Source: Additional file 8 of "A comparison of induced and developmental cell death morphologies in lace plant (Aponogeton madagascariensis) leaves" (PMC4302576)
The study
The authors expose pieces of lace plant leaf to heat, salt, acid or base at different strengths, film the living cells, and compare their morphology with that of the developmental cell death that forms the leaf's perforations.

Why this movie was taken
It is the strongest acid treatment, 12 M HCl. The tissue is from a window-stage leaf, in a region (NPCD cells) that does not die during normal perforation formation. The coverslip was sealed on two opposite sides and the acid added with the slide already on the microscope; when the first frame falls relative to acid addition is not stated. Single-panel colour DIC light microscopy of epidermal cells, with no stain or fluorescent marker. The pink is natural anthocyanin, in vacuoles of the underlying mesophyll. The movie was standardised to 1 min at about 1.25× playback, so it covers roughly 75 s of real time. No clock or scale bar is visible in the frames supplied.

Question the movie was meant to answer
How do the colour, internal structures and outer membrane of these leaf cells respond to concentrated acid, if at all, and when?

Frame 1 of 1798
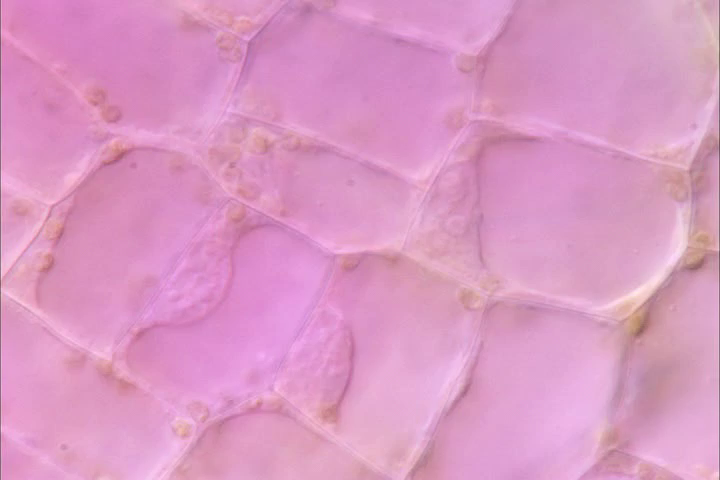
These are living epidermal cells in a part of the lace plant leaf that normally survives perforation. Each is mostly one large vacuole, with the cytoplasm squeezed into a thin layer against the wall by turgor. Small rounded plastids, probably chloroplasts, lie along the walls and in the corners. In several cells the cytoplasm thickens into a granular pocket with a smooth, curved inner edge, most likely the tonoplast, and some pockets may hold the nucleus. The anthocyanin belongs to mesophyll vacuoles beneath, so its tint overlies the epidermal cells without being theirs.

In healthy plant cells generally, proton pumps and selective membranes keep the cytoplasm near neutral and the vacuole mildly acidic. Concentrated HCl should overwhelm that control, damaging membranes and denaturing proteins. Anthocyanin also changes hue with pH, so the mesophyll could report acid entry, while loss of pigment could mean leakage or chemical breakdown.

For now the tissue looks intact: the pigment is widespread, the organelles are distinct, and no clear gap separates protoplast from wall. The curved edges do not indicate plasmolysis, because granular cytoplasm fills the space behind them. One frame cannot show whether cytoplasm is streaming, or whether acid has already reached these cells.

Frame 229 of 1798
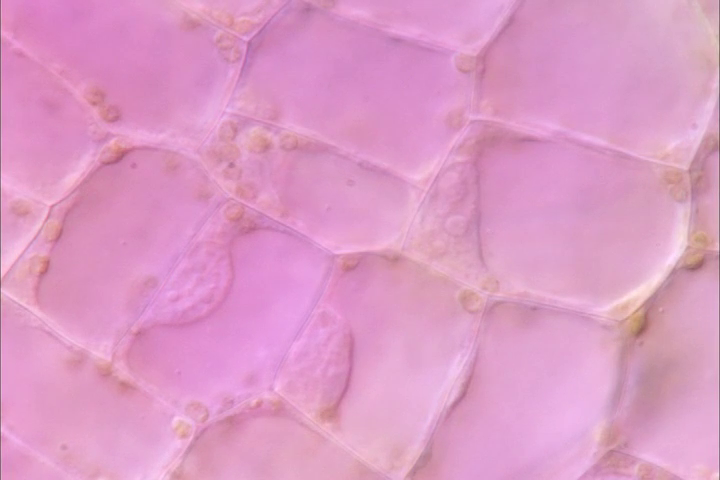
Over about ten seconds of real time the epidermal cells hold their organisation, with no visible sign of acid injury. The mesophyll below keeps its anthocyanin with no sustained change in hue, so nothing suggests that acid has overwhelmed those vacuoles or that pigment is leaking. The cytoplasmic pockets keep their smooth, curved inner edges, which suggests that the tonoplast still separates vacuole from cytoplasm, and no protoplast has pulled away from its wall.

The cytoplasm is not rigidly fixed: a few plastids near cell corners have shifted slightly, fine granules lie in different places, and the pocket contents look subtly rearranged. Slow streaming would explain this, but Brownian motion or a small focus change could too, so it is weak evidence of activity.

Probably the acid has not yet arrived here in a damaging dose, having to diffuse under the coverslip and through cuticle and wall. Brief buffering by the cells is possible, though unlikely to last against 12 M HCl.

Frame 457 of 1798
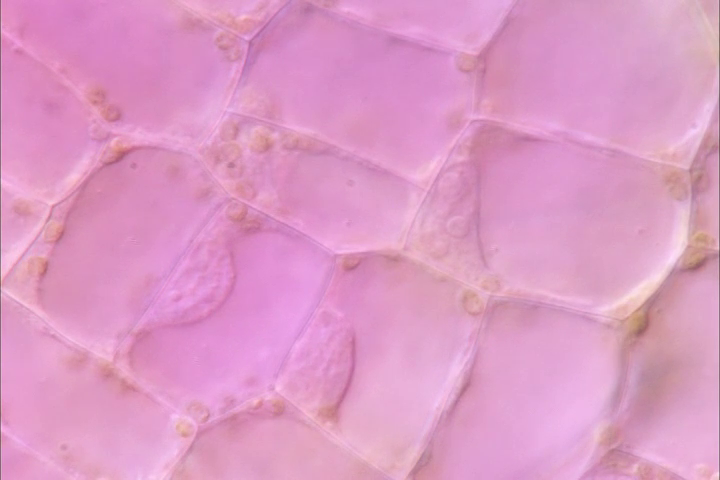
The epidermal cells remain intact about 19 seconds into the recording, still with no acid response I can identify. The pockets of cytoplasm keep their smooth inner borders and granular contents, so the tonoplast probably still holds, and the protoplasts remain against their walls. Mesophyll anthocyanin shows no progressive shift in hue or loss, arguing against a large pH change or leakage in those vacuoles.

The cell interiors are still fluid: tiny granules within the cell outlines keep changing position, while most plastids stay near the same walls and corners. Granules in the thin cytoplasm could be carried by streaming, whereas any in the vacuole could move by Brownian motion, so this mobility does not prove the cells are alive. It does argue against cytoplasm already coagulated throughout by acid. Delayed arrival of a damaging dose remains the likeliest explanation.

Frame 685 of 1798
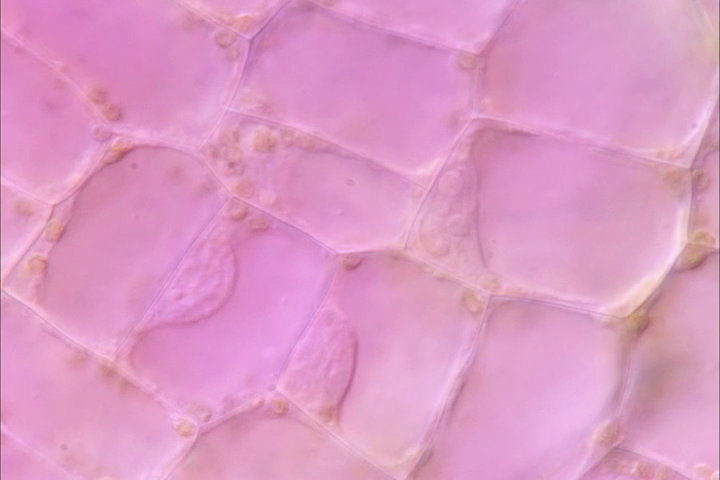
The epidermal cells still show no acid injury about 29 seconds into the recording. Their cytoplasmic pockets keep the same smooth borders, no protoplast has left its wall, and the mesophyll anthocyanin neither shifts hue nor fades beyond small fluctuations.

The contents of the wedge-shaped pocket barely move. Its three rounded bodies, probably vesicles or plastids, stay in place to within about a tenth of their own width, while their rims sharpen and soften, as a slight focus change would make them do. No streaming is therefore visible inside this pocket during these ten seconds, though slow flow of finer material could escape notice. The vacuole beside it is different: a tiny granule just outside the pocket's border keeps shifting back and forth by up to about a quarter of a plastid's width with no net direction, as expected of Brownian motion in fluid sap. The still border next to that moving granule fits a tonoplast that remains continuous.

A damaging dose has probably still not reached these cells; the unknown time of acid addition prevents reading this quiet period as a measure of resistance.

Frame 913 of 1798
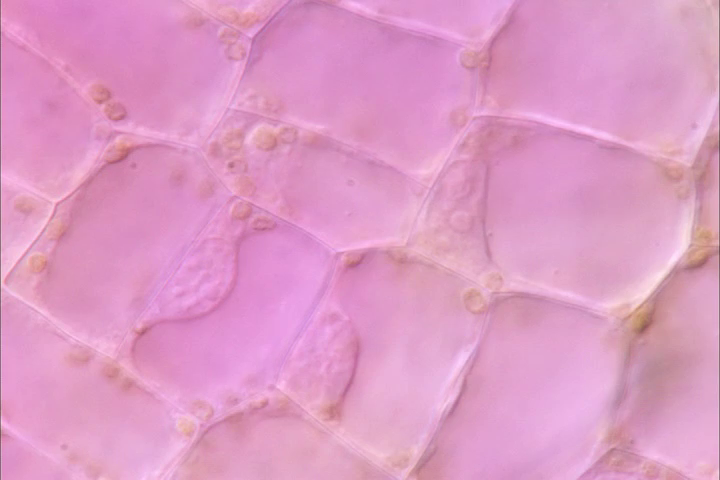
The epidermal cells are still holding their compartments about 38 seconds in, and neither they nor the mesophyll beneath show a clear acid response. Mesophyll anthocyanin keeps its hue and spread, so those vacuoles have probably not undergone a large pH change or lost much pigment. The protoplasts stay against their walls.

The border of the wedge-shaped pocket now sits slightly farther into the vacuole and looks straighter, a change that comes gradually rather than in a jump. Its rounded bodies have not rearranged: all three shift together by about a quarter of their width and keep their spacing, as the nearby walls shift too. That points mainly to a different level through the same pocket, with little redistribution of cytoplasm. Many plastids and wall edges also sharpen together, most clearly the ring-like plastid at a nearby cell junction, so the sharper outlines should not be read as swelling or coagulation. Granules in the vacuole of the cell with the wedge-shaped pocket still change position, consistent with fluid sap.

The likeliest reading is still that a damaging dose has not reached these cells.

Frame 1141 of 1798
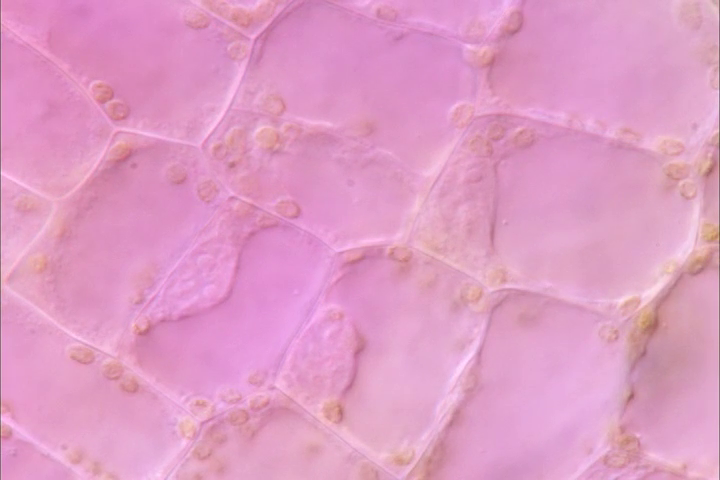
The epidermal cells still keep their compartments at about 48 seconds, with no clear acid response. Mesophyll anthocyanin almost holds its hue: it reddens by only about one percent overall and patchily, which is too little to separate from the moving focus. The epidermal protoplasts remain against their walls, so neither strong acidification of the pigmented vacuoles nor plasmolysis is evident.

The cytoplasmic pockets look different: one bulging pocket has become more angular and narrower toward its lower end, and its neighbour's edge is more uneven. Cytoplasm flowing behind a flexible tonoplast could do this, as could early membrane disturbance. However, plastids sharpen gradually along many walls while one cross-wall blurs, so the focal plane is moving and these are probably partly different levels through the same pockets. The plastids have come into focus rather than multiplied or swollen.

Granules in the adjoining vacuole still change position, consistent with fluid sap. A damaging dose has probably not yet arrived.

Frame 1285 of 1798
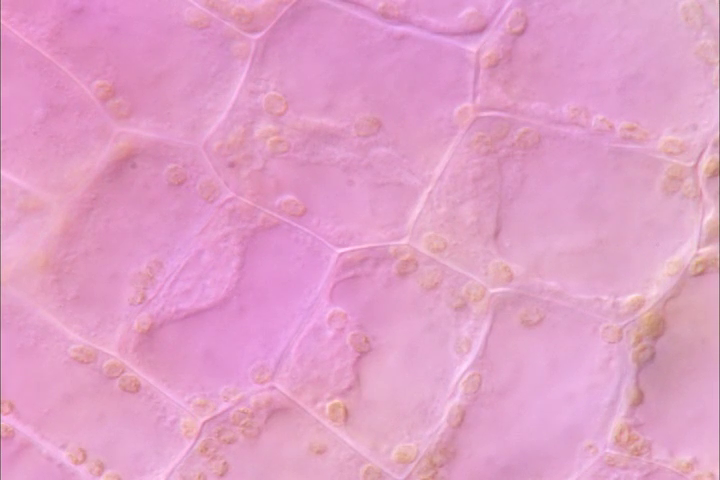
Most epidermal cells still show no acid injury at about 54 seconds; what changes is mainly the depth at which we see them. Plastids that were blurred over the cell interiors become distinct while walls and junctions elsewhere soften, and fine granular texture appears beside the wedge-shaped pocket. This probably shows the thin cytoplasm that wraps the vacuole's upper or lower face, as well as its sides, rather than plastids gathering or cytoplasm coagulating.

One cell may be an exception. In a partly visible cell at the margin, beyond the large cell next to the clustered plastids, the protoplast's edge begins to cut across a wall corner at about 50 seconds and by now arcs over it, leaving a smooth wedge outside. That would be early plasma-membrane retraction, but a rounded corner seen at a deeper level could look the same.

The two bulging pockets lose contrast gradually, along with nearby walls, without bursting or collapsing, so their earlier change in outline was largely optical. Mesophyll anthocyanin nearly keeps its hue, and tiny granules beside the wedge-shaped pocket still change position, consistent with fluid sap.

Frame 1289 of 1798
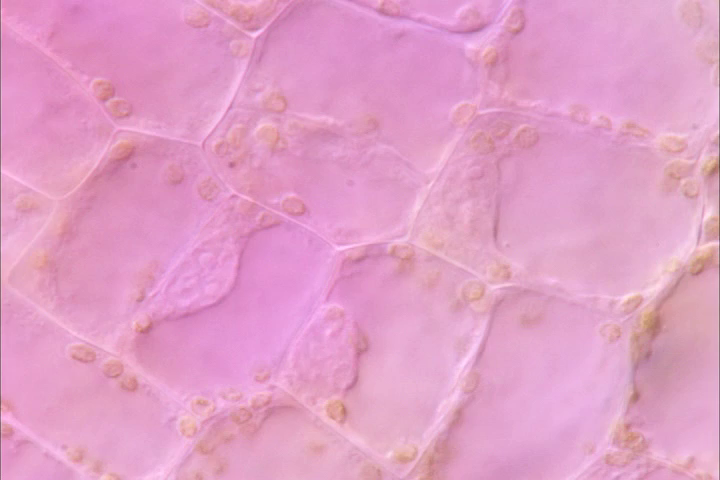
The epidermal cells have probably not changed physiologically in this fraction of a second. Plastids and walls across many cells sharpen or blur together within a few frames, while the wall junctions barely move sideways, so the whole tissue has been brought to a different focal level. The plastids that fade have gone out of focus, not disintegrated.

The new level gives a better view of the two bulging pockets. Their rounded contents and mostly smooth, continuous borders are clear again, so the tonoplasts there probably still hold. This strengthens the view that the pockets' earlier angular outlines and loss of contrast were largely optical, not membrane failure.

The rounded protoplast edge in the marginal cell survives the refocus. The tissue now looks much as it did a few seconds earlier, yet the arc across that cell's corner is stronger than it was then, which favours real retraction of the plasma membrane over a focus effect. Elsewhere no protoplast has clearly left its wall, and mesophyll anthocyanin keeps its hue and spread. Incoming liquid could have lifted or flexed the leaf, but manual refocusing explains the jump equally well.

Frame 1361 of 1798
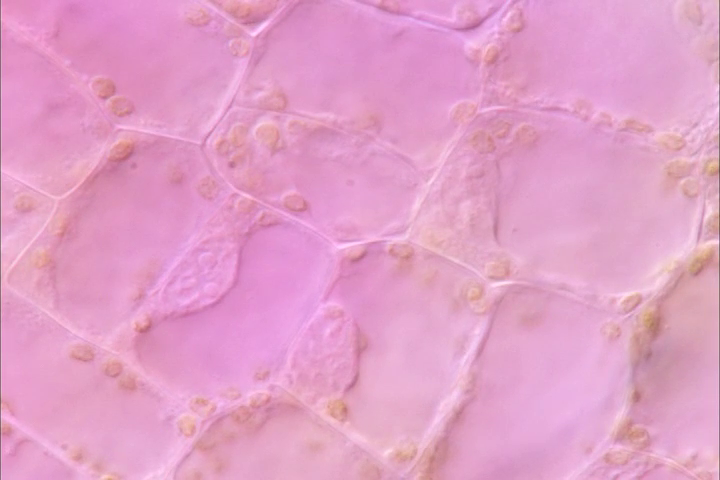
Most epidermal cells still hold their compartments at about 57 seconds, but two protoplasts are probably starting to draw in. In the marginal cell the arc across the wall corner grows broader and darker, and in the cell with clustered plastids a narrow curved edge now separates from the wall near the wedge-shaped pocket. Earlier frames at about this focal level show neither, so early plasma-membrane retraction is likely, although small focus drift continues. Loss of turgor or osmotic loss of water to the acid would both do this while the cytoplasm still looks normal.

Both bulging pockets keep smooth, continuous borders around rounded contents, so their tonoplasts probably remain intact. Mesophyll anthocyanin nearly keeps its hue. The cross-wall that had blurred is becoming distinct again above the cell with clustered plastids, which confirms that the earlier blurring was optical.

In the vacuole beside the wedge-shaped pocket, a tiny granule drifts a short way inward from the pocket's edge while that edge stays put. The sap there is therefore still fluid, although Brownian motion or slight flow could move the granule even in a dead cell.

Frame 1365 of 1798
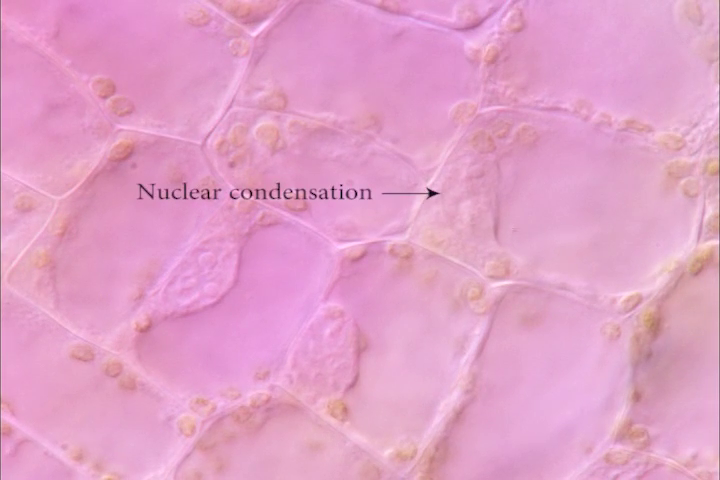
The epidermal cells do not visibly change in this fraction of a second. What is new is the authors' label, which assigns nuclear condensation to the wedge-shaped pocket. The nucleus therefore probably lies there, among contents I had read only as plastids or vesicles; a faint curved outline larger than the plastids may be its edge.

Condensation means chromatin packing into a smaller, denser mass. Strong acid could cause this directly by precipitating nuclear proteins and chromatin, which would suit a response within a minute better than a slower, gene-directed death programme. Here, though, the pocket stays granular with the same curved border, and I cannot trace a nucleus shrinking or sharpening. The label may mark a change that is about to begin, and unstained DIC cannot identify chromatin directly.

Mesophyll anthocyanin keeps its hue and most protoplasts stay against their walls; the rounded edges in the marginal cell and the cell with clustered plastids do not move. Any nuclear response here would precede obvious pigment change.

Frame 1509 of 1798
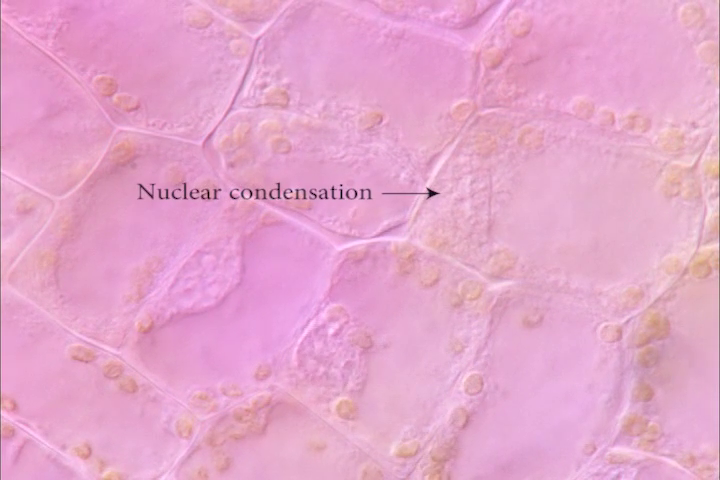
The epidermal cells are now probably being killed by acid: over about four seconds their cytoplasm turns coarse, cell after cell. At about 59 seconds, within less than a second, the labelled wedge-shaped pocket becomes ridged and the marginal cell coarsens too. The pocket's border thins to a line and granules then appear beyond it, so the tonoplast there has probably failed. The cell with clustered plastids roughens next, at about 61 to 62 seconds, and the lower bulging pocket turns lumpy last, near 62.5 seconds, while the other bulging pocket keeps its outline. A focus shift should not produce this staggered order.

Acid entering cells at different times would explain the sequence, precipitating proteins and disrupting the tonoplast. The ridging fits the authors' nuclear condensation, but I cannot separate chromatin from coagulating cytoplasm.

In the cell with clustered plastids the protoplast now arcs over two wall junctions, leaving smooth wedges outside. This rounding began before its cytoplasm coarsened, as expected if it lost turgor or water first. Mesophyll anthocyanin has begun to redden, clearly beneath the wedge-shaped pocket's cell and the large cell beside it and hardly at all beneath the bulging pockets.

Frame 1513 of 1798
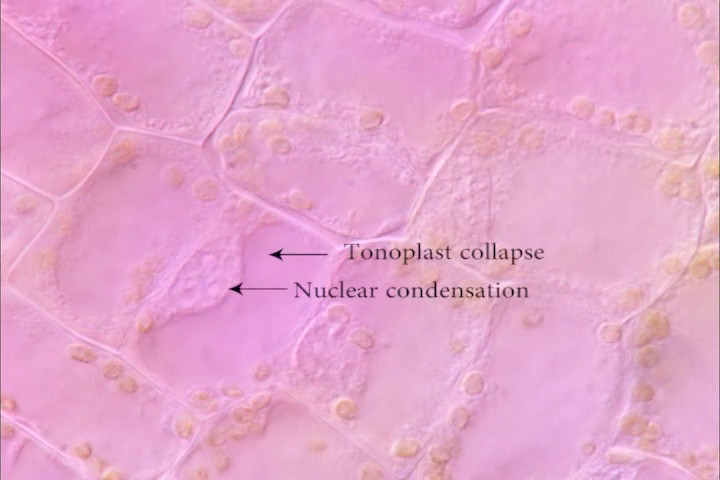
The acid-injured epidermal cells barely change in this fraction of a second; what is new is the authors' label, which places nuclear condensation in the upper bulging pocket and tonoplast collapse near the vacuole's edge in the same cell. That pocket therefore probably holds a nucleus, as I had suspected, and my reading of its persistent outline as an intact tonoplast is no longer secure.

The pocket still has a traceable border around lumpy contents, and I see no membrane rupture or recoil yet. The first label preceded visible roughening by about two seconds, so this pair may mark changes about to occur. Acid could disrupt the tonoplast and precipitate chromatin directly, and vacuolar sap mixing with cytoplasm would compound the damage. The neighbouring lower pocket looks only slightly softer, within the range of focus drift.

Mesophyll anthocyanin is retained. The rounded protoplast edge in the cell above stays where it was, and the newly labelled cell's own protoplast has not visibly left its wall.

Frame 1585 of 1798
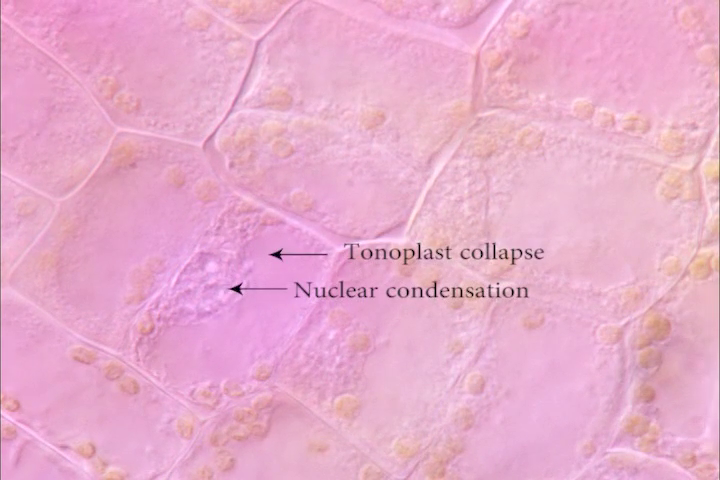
The labelled cell now loses its internal order within about three seconds, probably as acid disrupts its tonoplast and precipitates its cytoplasm. The upper bulging pocket first keeps its smooth border; at about 64 seconds that border turns uneven, and coarse granules spread through the cytoplasm above it and down the strand below. By about 66 seconds the edge facing the vacuole is ragged, matching the authors' tonoplast collapse, which their label anticipated by a second or two. The membrane seems to fail by gradual breakdown, without visible recoil.

Inside the pocket, one rounded body and several lumps stand out more against rough surroundings. This fits nuclear condensation, but I can measure no clear shrinkage, and coagulating cytoplasm could look similar. The lower bulging pocket has also lost its outline.

The mesophyll beneath the cells affected earlier turns distinctly paler and redder, most strongly under the large cell two cells away, while beneath the labelled cell it hardly changes. Anthocyanin therefore responds region by region, a few seconds behind the cytoplasm above it, probably as acid reaches those vacuoles. In the cell above, the protoplast stays rounded off its wall junctions, so there the plasma membrane withdrew before this neighbour's tonoplast failed.

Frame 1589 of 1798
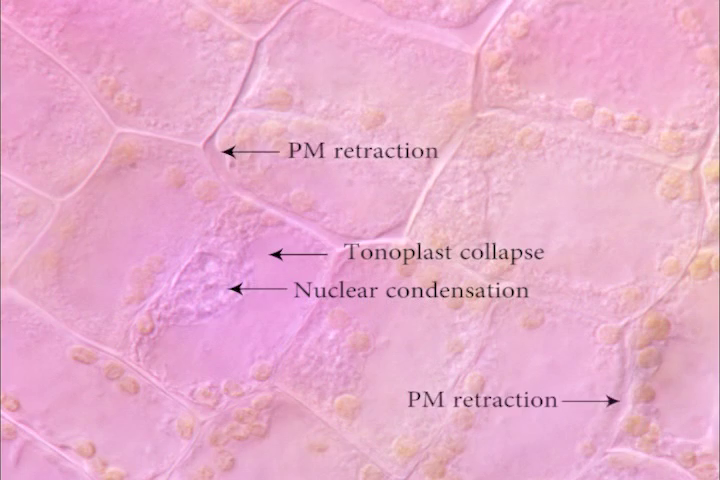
The acid-injured protoplasts do not measurably move in this fraction of a second; the authors' new labels place plasma-membrane retraction in the cell above the collapsing one and along a side wall of a cell farther toward the plastid-lined edge. In the first, the cytoplasm has a rounded margin that cuts across the cell's corners instead of filling them; in the second, a faint line runs beside the wall. Both were already present in the previous frame, and the first has been developing for several seconds, so the label follows the event.

A protoplast pulls inward once turgor no longer presses it against the wall. Concentrated acid could first draw water out osmotically while the membranes are still selective, which would suit the cell above, because its margin rounded before its cytoplasm coarsened. Leakage through failing membranes and shrinkage of coagulating cytoplasm could then carry it further. DIC shows the protoplast's edge, not the membrane itself, and a wall seen obliquely could mimic the faint line.

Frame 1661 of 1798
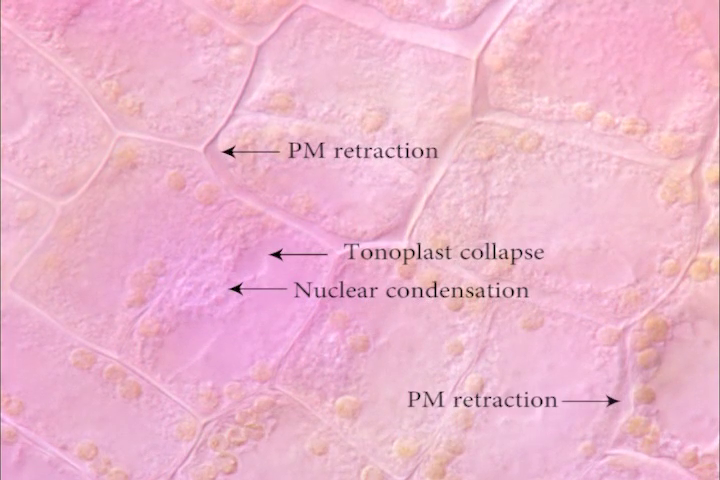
Acid damage is probably still deepening in the labelled cell and spreading past it. By about 69 seconds the nuclear pocket has lost its last distinct border and its contents form a rough, low-contrast patch. Most of the definition goes in the first half second or so. Precipitated protein and chromatin, no longer held behind a tonoplast, would look like this, but nearby plastids soften too, so focus drift contributes and I cannot confirm a condensed nucleus. In the cell's vacuole a thin curved line appears at about 68 seconds and sharpens; it may be a loose sheet of tonoplast, or a membrane at another level.

On the far side of the collapsed cell, the cytoplasm around a cluster of plastids also turns rough at about 68 seconds.

The mesophyll anthocyanin now shifts toward a paler, redder tint across most of the tissue, reaching the region beneath the labelled cell. Anthocyanins generally redden in acid, so protons are probably reaching those vacuoles; the paling could also reflect leakage.

In the cell above, the space between one side wall and the granular protoplast nearly doubles, partly because the protoplast's edge moves inward and partly because the wall's outline shifts. Retraction therefore probably continues. Many plastids remain discrete.

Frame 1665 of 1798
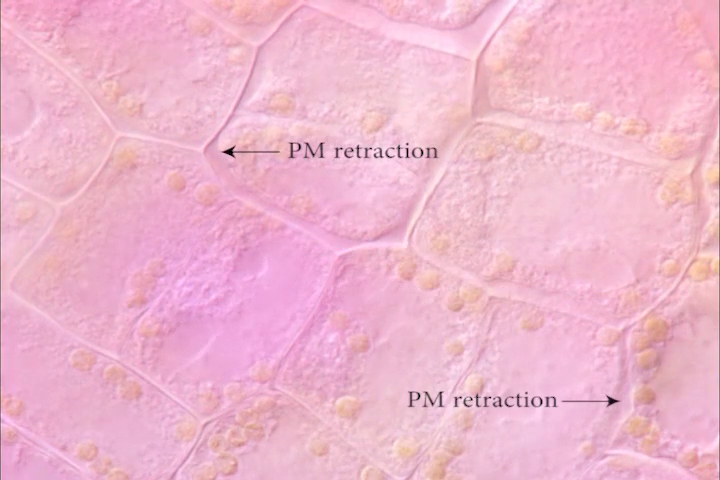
The acid-injured cells do not visibly change in this fraction of a second; the authors have only withdrawn the tonoplast and nuclear labels, so this is not recovery. The damaged cell's coarse cytoplasm stays massed around the nuclear region with a ragged edge, while the neighbouring vacuolar space remains comparatively smooth. Although the tonoplast has probably failed, its contents have not dispersed evenly through the sap, as might be expected if acid had coagulated the cytoplasm into a stiff mass.

In the cell above, the protoplast still rounds away from the lower wall junction, leaving a smooth wedge outside it, which supports plasma-membrane retraction, though an obliquely seen wall could contribute. It retracts no further here. Several rounded plastids along the wall of the cell next to the collapsed one, now unobscured, remain discrete, so their shape outlasts the tonoplast's order; that does not show they still function. Mesophyll anthocyanin is unchanged.

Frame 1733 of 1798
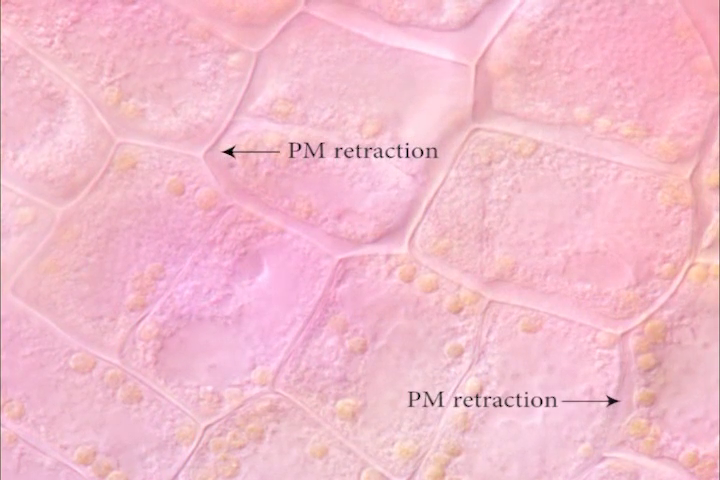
The acid injury is still spreading: by about 72 seconds, cytoplasm in the cells beyond the collapsed one has coarsened too. The cell at the far side of the collapsed one had a smooth curved inner border; it roughens gradually into a thick granular rim, probably as its proteins precipitate and its tonoplast fails, and the cell above it also looks coarser. In the collapsed cell's vacuole, the thin curved line bends, breaks up and disappears by about 71 seconds, as a remnant of tonoplast might, though its identity is a guess.

The mesophyll anthocyanin does not shift everywhere at once. Beneath the cells damaged first its hue has nearly stopped changing, while beneath the collapsed cell and its outer neighbours it is still reddening. An illumination change would not do this; acid reaching the pigmented vacuoles at different times would.

In the labelled upper cell and the large cell holding the wedge-shaped pocket, the smooth band beside the wall looks broader. The protoplast's edge stays nearly in place and it is mainly the wall's outline that moves outward and sharpens, so much of this broadening is probably a sloping wall seen at a new level. The collapsed cell's cytoplasm stays massed in place and its plastids remain discrete, as expected if it has coagulated.

